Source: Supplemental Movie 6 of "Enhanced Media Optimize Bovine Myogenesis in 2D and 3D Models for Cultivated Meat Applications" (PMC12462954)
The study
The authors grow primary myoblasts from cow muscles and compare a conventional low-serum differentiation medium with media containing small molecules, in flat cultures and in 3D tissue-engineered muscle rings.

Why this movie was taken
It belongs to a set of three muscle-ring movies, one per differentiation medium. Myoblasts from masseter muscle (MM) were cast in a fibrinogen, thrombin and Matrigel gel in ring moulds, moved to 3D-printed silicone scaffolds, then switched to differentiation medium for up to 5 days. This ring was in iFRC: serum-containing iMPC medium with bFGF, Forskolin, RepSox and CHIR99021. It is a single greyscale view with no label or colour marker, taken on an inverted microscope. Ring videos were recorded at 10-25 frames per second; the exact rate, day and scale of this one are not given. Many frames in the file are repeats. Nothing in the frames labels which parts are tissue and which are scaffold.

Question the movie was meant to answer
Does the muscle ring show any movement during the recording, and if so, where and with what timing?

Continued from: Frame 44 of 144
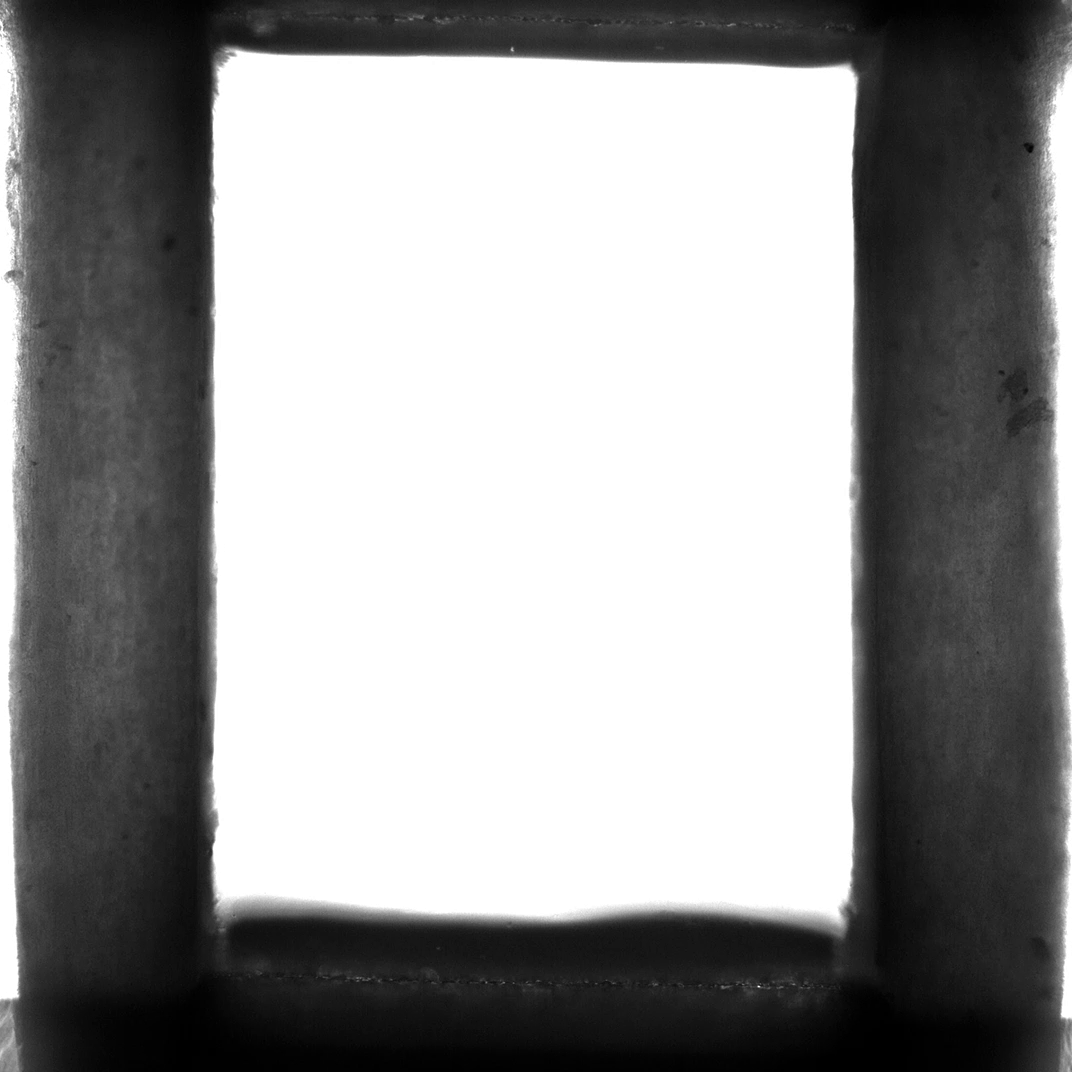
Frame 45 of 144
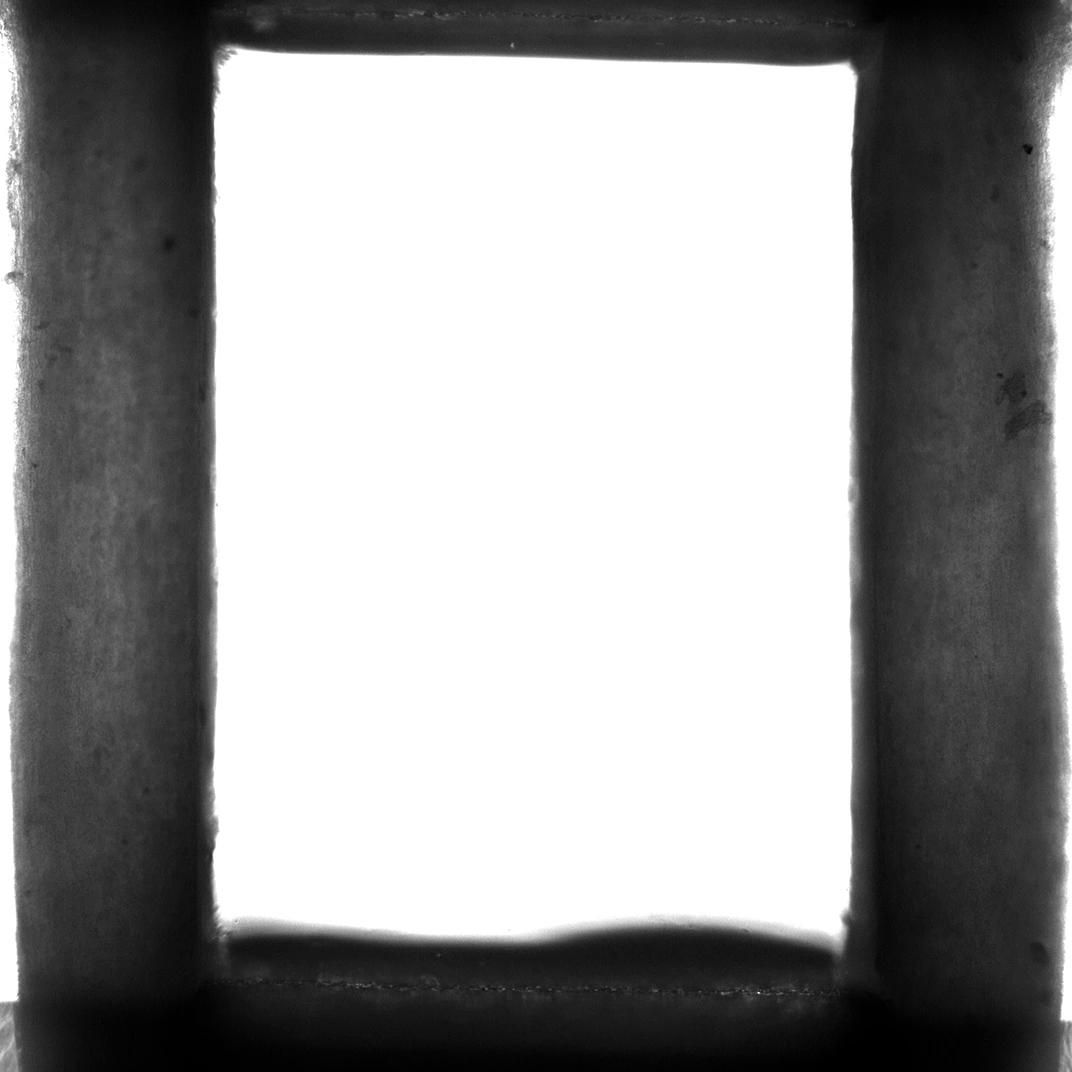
The ring lengthens at once after its sixth shortening, so this contraction is again a brief twitch and the burst remains unfused. In one step the lower crossbar's inner edge recedes, its dark rim thins and the upper crossbar edges the opposite way, as if force has fallen and the stretched matrix and holder are recoiling. The trough withdraws more than the hump, retracing the shortening in reverse, while a speck within the rim moves about a third as far as the trough. This reversible rolling or bending suggests an elastic anchor rather than tissue slipping along it.

Calcium reuptake and cross-bridge detachment probably drive the fall. Forskolin might speed reuptake, since cAMP signalling can relieve phospholamban's brake on the calcium pump in slow muscle, and adult cattle masseter is mostly slow-fibred. That remains a guess: neither fibre type nor calcium is shown here, and the uncertain frame timing gives no relaxation rate.

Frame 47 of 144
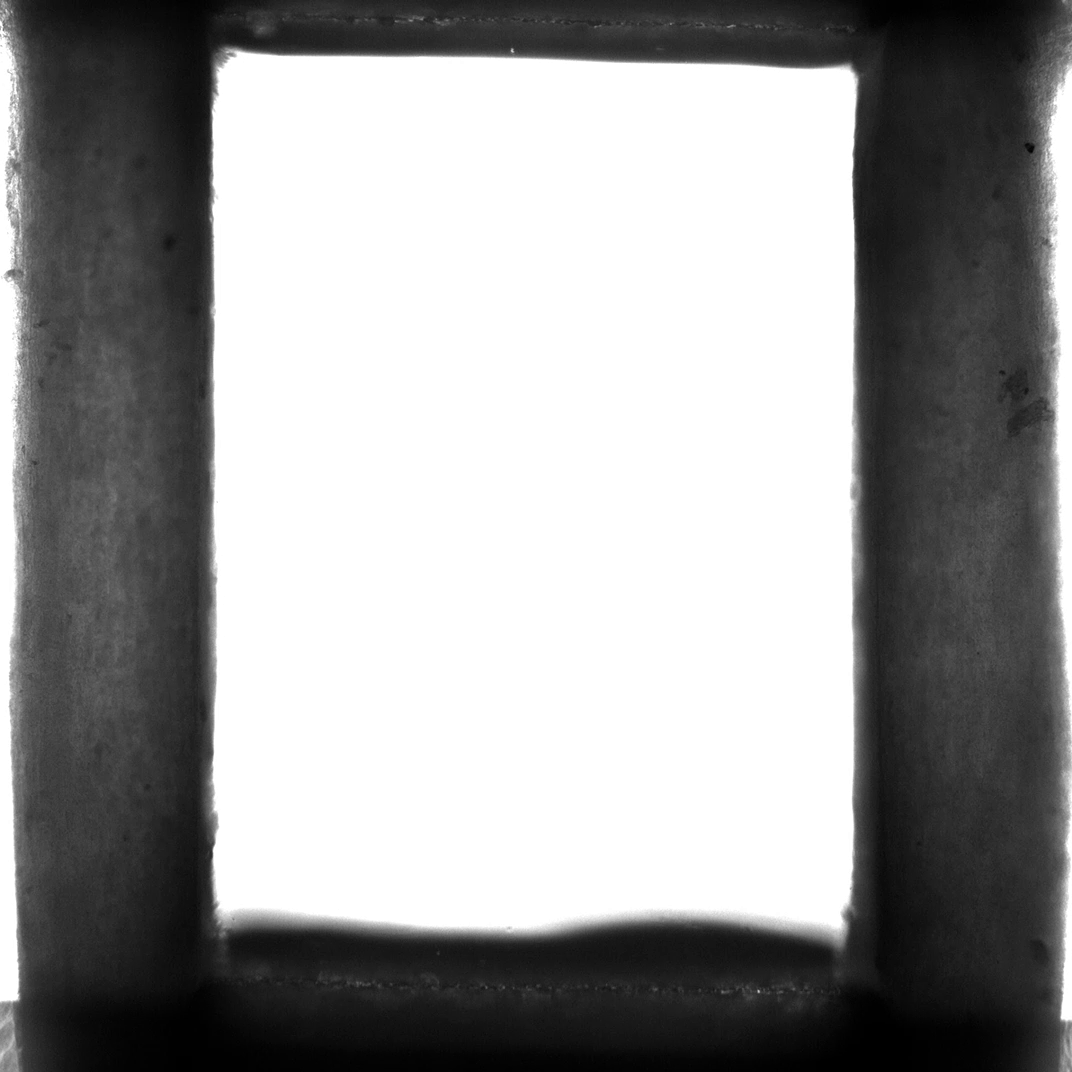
The ring finishes its sixth relaxation and then shortens for a seventh time, so its myotubes have probably fired together again and the burst goes on. Through frame 46 the lower crossbar's inner edge recedes further. By frame 47 it has moved back into the opening, past its frame 45 position, with a thicker dark rim, while the upper crossbar edges toward it. The grainy scaffold line advances only about a third as far as the edge, so rolling or deformation at the anchor still magnifies the arms' small length change.

Onsets now fall at about frames 31, 34, 37, 40, 43 and 47, a recurring gap of roughly three frames with no trend. Each return to a longer length suggests that calcium reuptake keeps pace with release, preventing a fused tetanus. This is consistent with repetitive spontaneous firing, but unseen stimulation is not excluded. The middle of the arms has already shifted at least as far as their lowest part, and the upper crossbar has made its full travel, so frame 47 probably catches the rise rather than the peak.

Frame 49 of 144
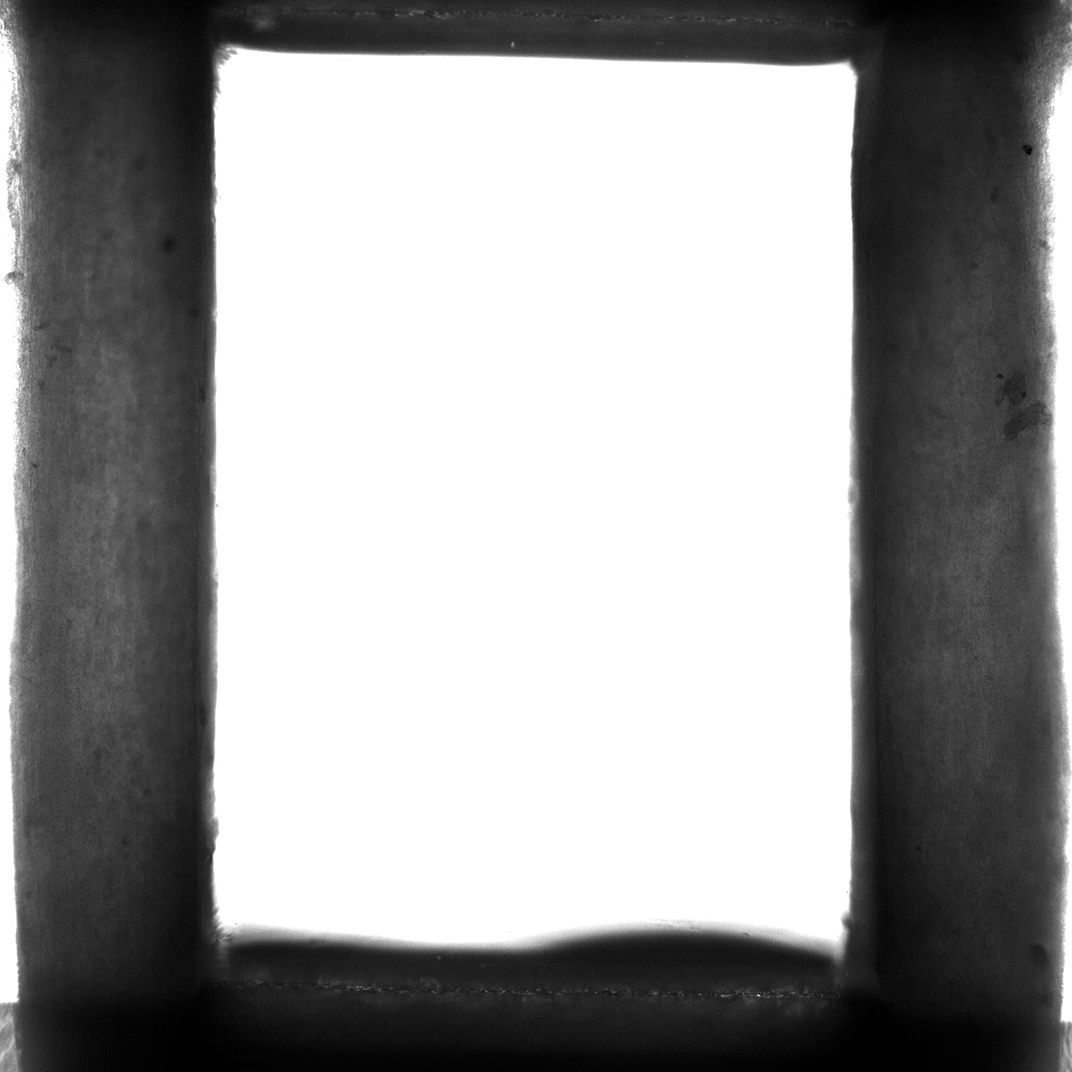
The ring passes the peak of its seventh shortening and relaxes. The lower crossbar's inner edge stands almost equally far in at frames 47 and 48, but the ring is not holding its force: by frame 48 the upper crossbar has edged back and marks near mid-length on the arms have recoiled by about a third to two-thirds. The peak therefore probably fell between the two frames. By frame 49 the lower edge recedes clearly, its dark rim thins and marks low on the arms follow outward.

This repeats the pattern of the second event, where a similar pair of frames straddled the peak. Twitches with and without such a pair need not differ in their biology, since the camera catches each at a different phase of what looks like much the same rise and fall. A prompt fall again fits calcium reuptake and cross-bridge detachment soon after activation. The trough again withdraws more than the hump, and the rim speck moves much less than the edge, which supports the same elastic rolling at the anchor. The burst remains unfused, and its trigger is still unseen.

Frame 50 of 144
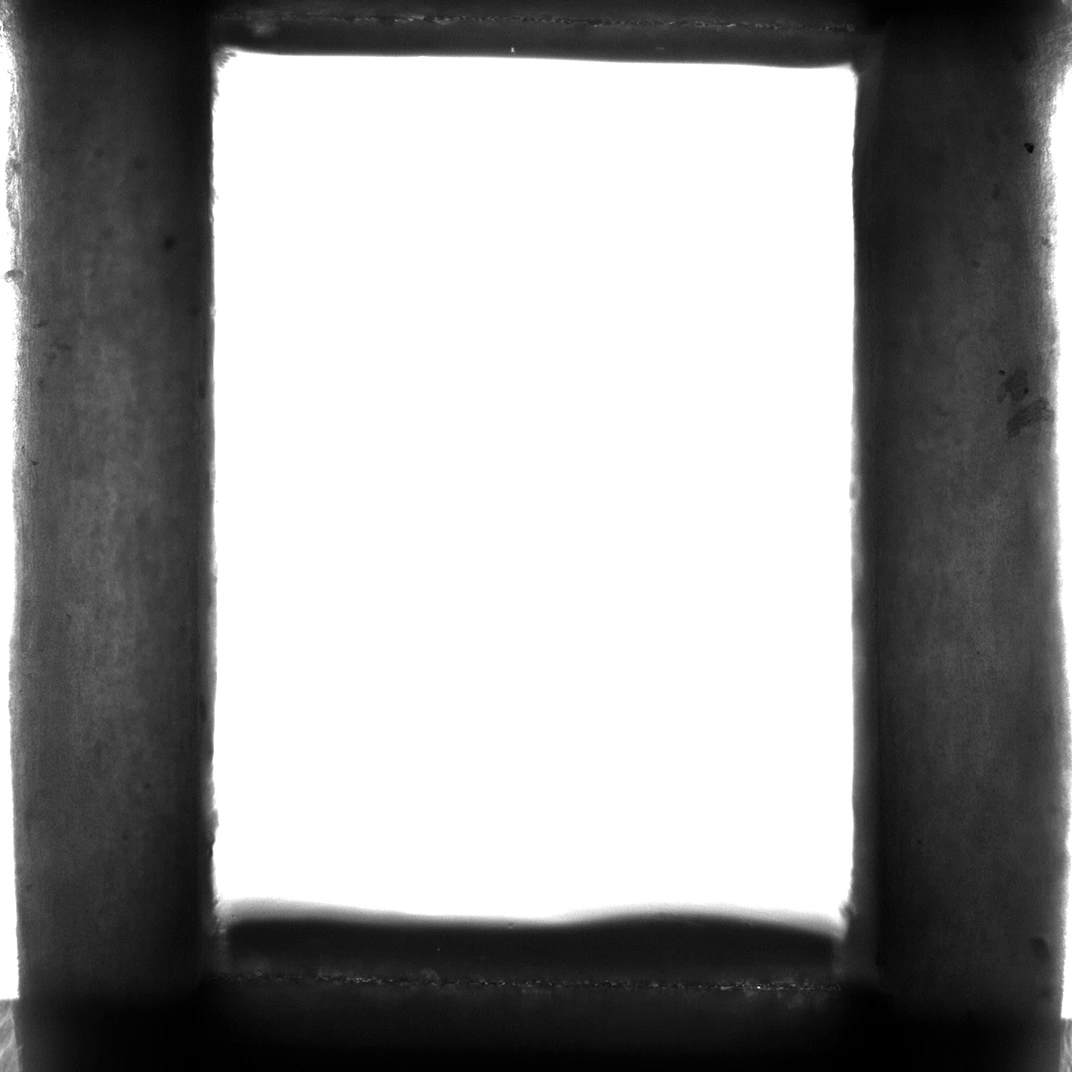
The ring shortens for an eighth time, directly after the relaxation seen at frame 49, so its myotubes have probably been reactivated with little or no pause. In one step the lower crossbar's inner edge jumps into the opening and its dark rim thickens, while the upper crossbar edges toward it. Marks low on the arms shift inward by about a quarter of the edge's travel, and those near mid-length about half as far as the low ones. The rim speck again advances much less than the trough, and the hump moves less than the trough, repeating the rolling at the anchor.

The latest twitches keep the spacing of about three frames seen since the burst began, with gaps that still vary by roughly half a frame. This fits rhythmic spontaneous firing, but unseen pacing is not excluded. Such quick re-shortening implies that enough calcium can be released again soon after the last twitch. The lower edge's inward position is close to those at frames 38 and 44, so successive twitches show no clear build-up or fatigue. Because lengthening intervened, the burst remains unfused, although some residual force may carry over between twitches.

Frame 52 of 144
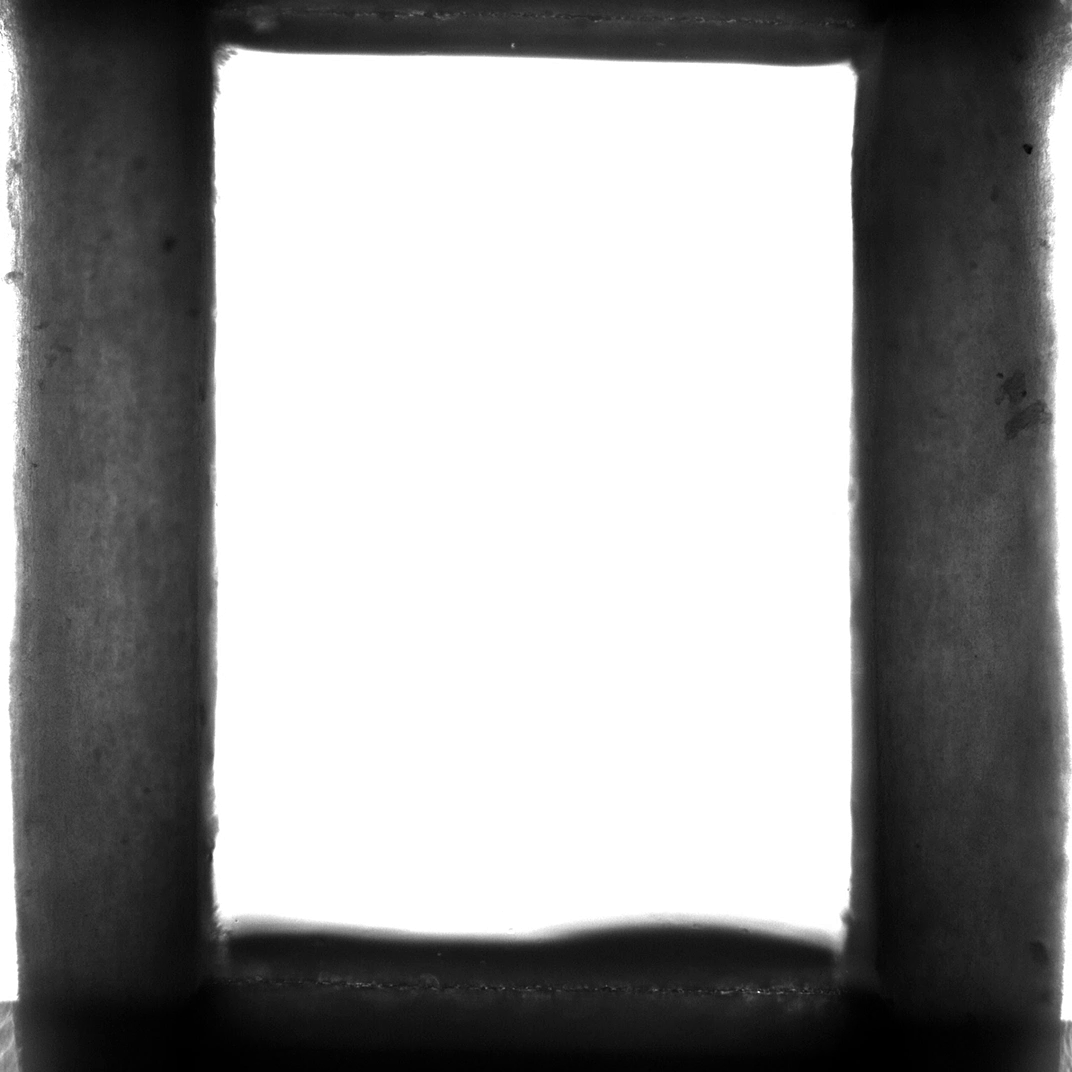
The ring lengthens after its eighth shortening, so its myotubes have probably relaxed from another brief twitch and the burst remains unfused. Between frames 50 and 52 the lower crossbar's inner edge recedes and its dark rim thins, while the upper crossbar edges the opposite way. Marks low on the arms follow outward and upper ones hardly move. Calcium reuptake and cross-bridge detachment would let the stretched matrix and bent holder recoil in this way, though calcium is not imaged.

The lower edge withdraws most at the end away from its hump, whereas the rim speck moves less than half as far as the edge. Because the low marks on both arms shift by similar small amounts, uneven local stiffness or thickness at the anchor is a likelier cause than one arm pulling much harder. Repeated lengthening shows that relaxation still follows closely spaced activations, but whether the burst is ending cannot yet be told.

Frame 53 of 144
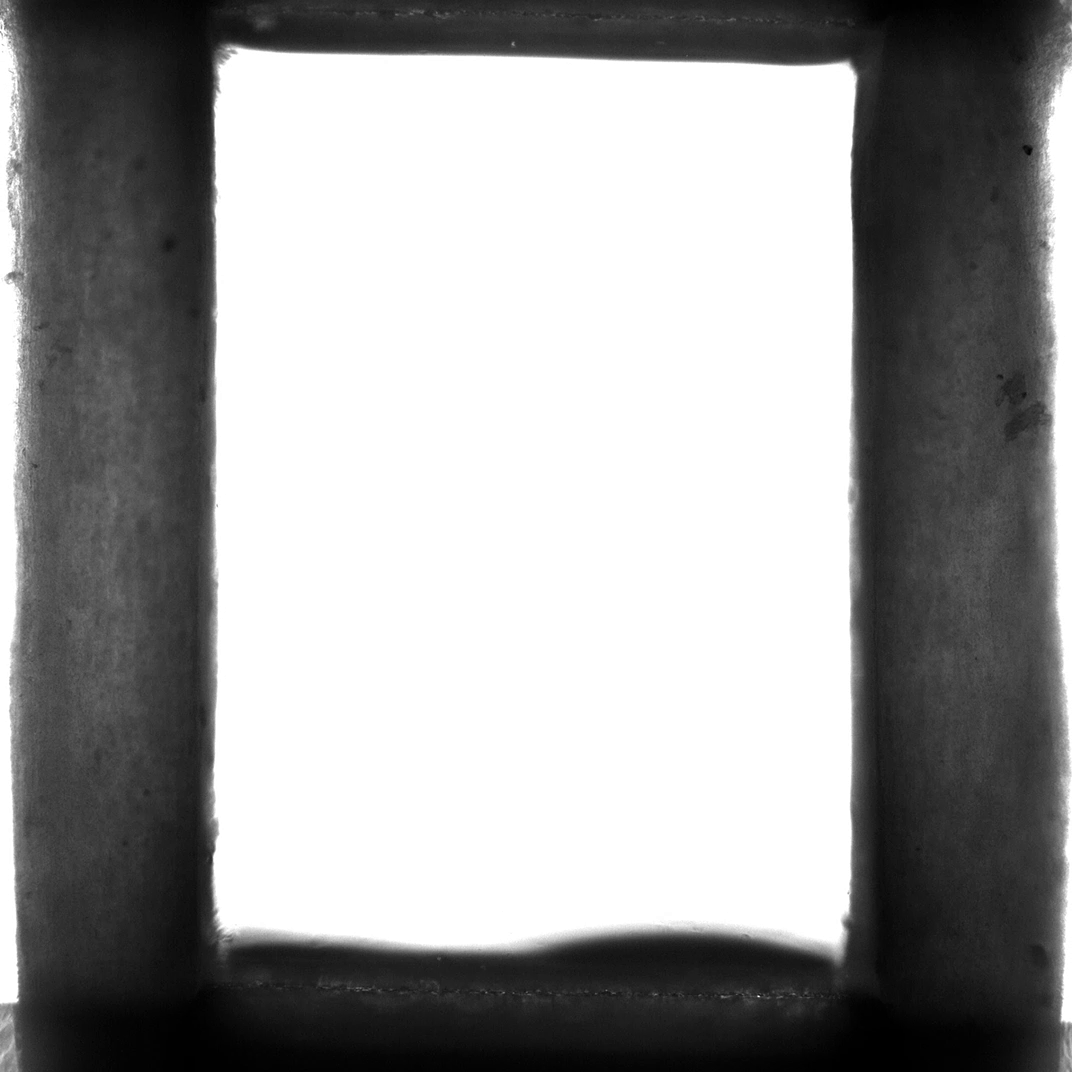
The ring keeps lengthening, so its muscle was only partly relaxed at frame 52 and is still losing force from the eighth shortening. The lower crossbar's inner edge recedes clearly again and its dark rim thins, while the upper crossbar edges very slightly the opposite way. The trough withdraws somewhat more than the hump, and the rim speck less than half as far, which fits the same elastic rolling at the anchor.

Residual calcium and attached cross-bridges probably still held some tension one frame ago, with continued reuptake now letting the matrix and holder recoil further. A twitch starting at that point would have begun from a partly contracted state, so some summation within the burst is possible, although the earlier peaks show no clear build-up.

The run's spacing of about three frames would make another shortening due about now. Frame 51 only duplicates frame 50, however, so little new time may have passed, and its absence here does not count as a missed beat or show that the burst has ended. The ring is still slightly short of its resting length.

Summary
Masseter myoblasts in a compacted fibrin-Matrigel ring appear to have formed contractile muscle that pulls on two anchors. The ring was recoiling from a shortened position at frame 1, mostly done by about frame 5, then still through frame 30. It then twitched seven times, at about frames 31, 34-35, 37-38, 40-41, 44, 47-48 and 50, with gaps of about three frames, and was lengthening again by frame 53. Further clusters of one to five twitches follow to the end of the recording, separated by pauses, the longest about 20 frames.

Myotubes probably release calcium from the sarcoplasmic reticulum, myosin pulls on actin, and reuptake then lets the stretched matrix and holder recoil. None of these molecular steps is imaged. Relaxation kept pace with reactivation, preventing a fused tetanus. Displacement grows along the arms from the upper to the lower end, so shortening is spread along them and amounts to roughly 1% or less of their length. Rolling or bending at the lower anchor magnifies this at its inner edge, which travels about 3% of the opening's height.

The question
Yes, the ring moves. The lower anchor's inner edge moves most, marks low on the arms about a quarter as far, those near mid-length less, and the upper anchor's edge slightly in the opposite direction, which argues against stage drift. Timing is a recoil in frames 1-10, rest to frame 30, a seven-twitch burst to frame 53, then twitches at about frames 59-67 (three), 90-95 (two), 102-117 (five), 125-137 (about five) and 143. Frames 1, 30, 38, 44 and 53 show the different lengths.

Only five frames (51, 55, 135, 139 and 142) are near-exact repeats, so the first burst is barely affected, although a few frames may also be missing late on. If the file keeps the stated 10-25 frames per second, the burst rhythm is roughly 3-8 twitches per second; the true rate is not given. The companion ring in conventional medium shows no detectable movement and the iFRhi ring twitches, which makes a shaking microscope unlikely. The movie cannot separate spontaneous from stimulated activity, and one ring per medium cannot show that iFRC caused the movement.

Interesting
1. Twitches cluster into bursts with fairly even spacing, separated by uneven silences. Pacemaker-like myotubes or an unseen stimulus could cause this. I am confident of the clustering and unsure of the cause. Timestamped recordings with a stimulus log, calcium imaging and tetrodotoxin to block sodium channels would help.

2. The twitches look nearly stereotyped: with different sampling phases allowed for, they fall close to one curve of rise and fall, and well-sampled peaks, including frame 1, reach almost the same position. Apparent plateaus and weak twitches come mainly from sparse sampling. There is thus no clear sign of summation or fatigue, perhaps because the same myotubes fire together each time. I am fairly sure of the similarity, less sure of the mechanism. Faster imaging with a force transducer, and paced pulses of increasing frequency, would test it.

3. The upper end of both arms seems to start each twitch before the lower end, as in frames 34 and 37. A camera reading rows in sequence would produce this, and the iFRhi ring shows the same order, so I favour that over activation spreading along the ring. Turning the ring round on the stage, or using a global shutter, would decide.

4. The two ends yield unequally, and the lower edge's trough often moves more than its hump. Local stiffness, tissue thickness or holder geometry could explain this better than unequal myotube activity. I am confident of the asymmetry and unsure of the source. Tracking beads in both arms and imaging sarcomeres could separate these.

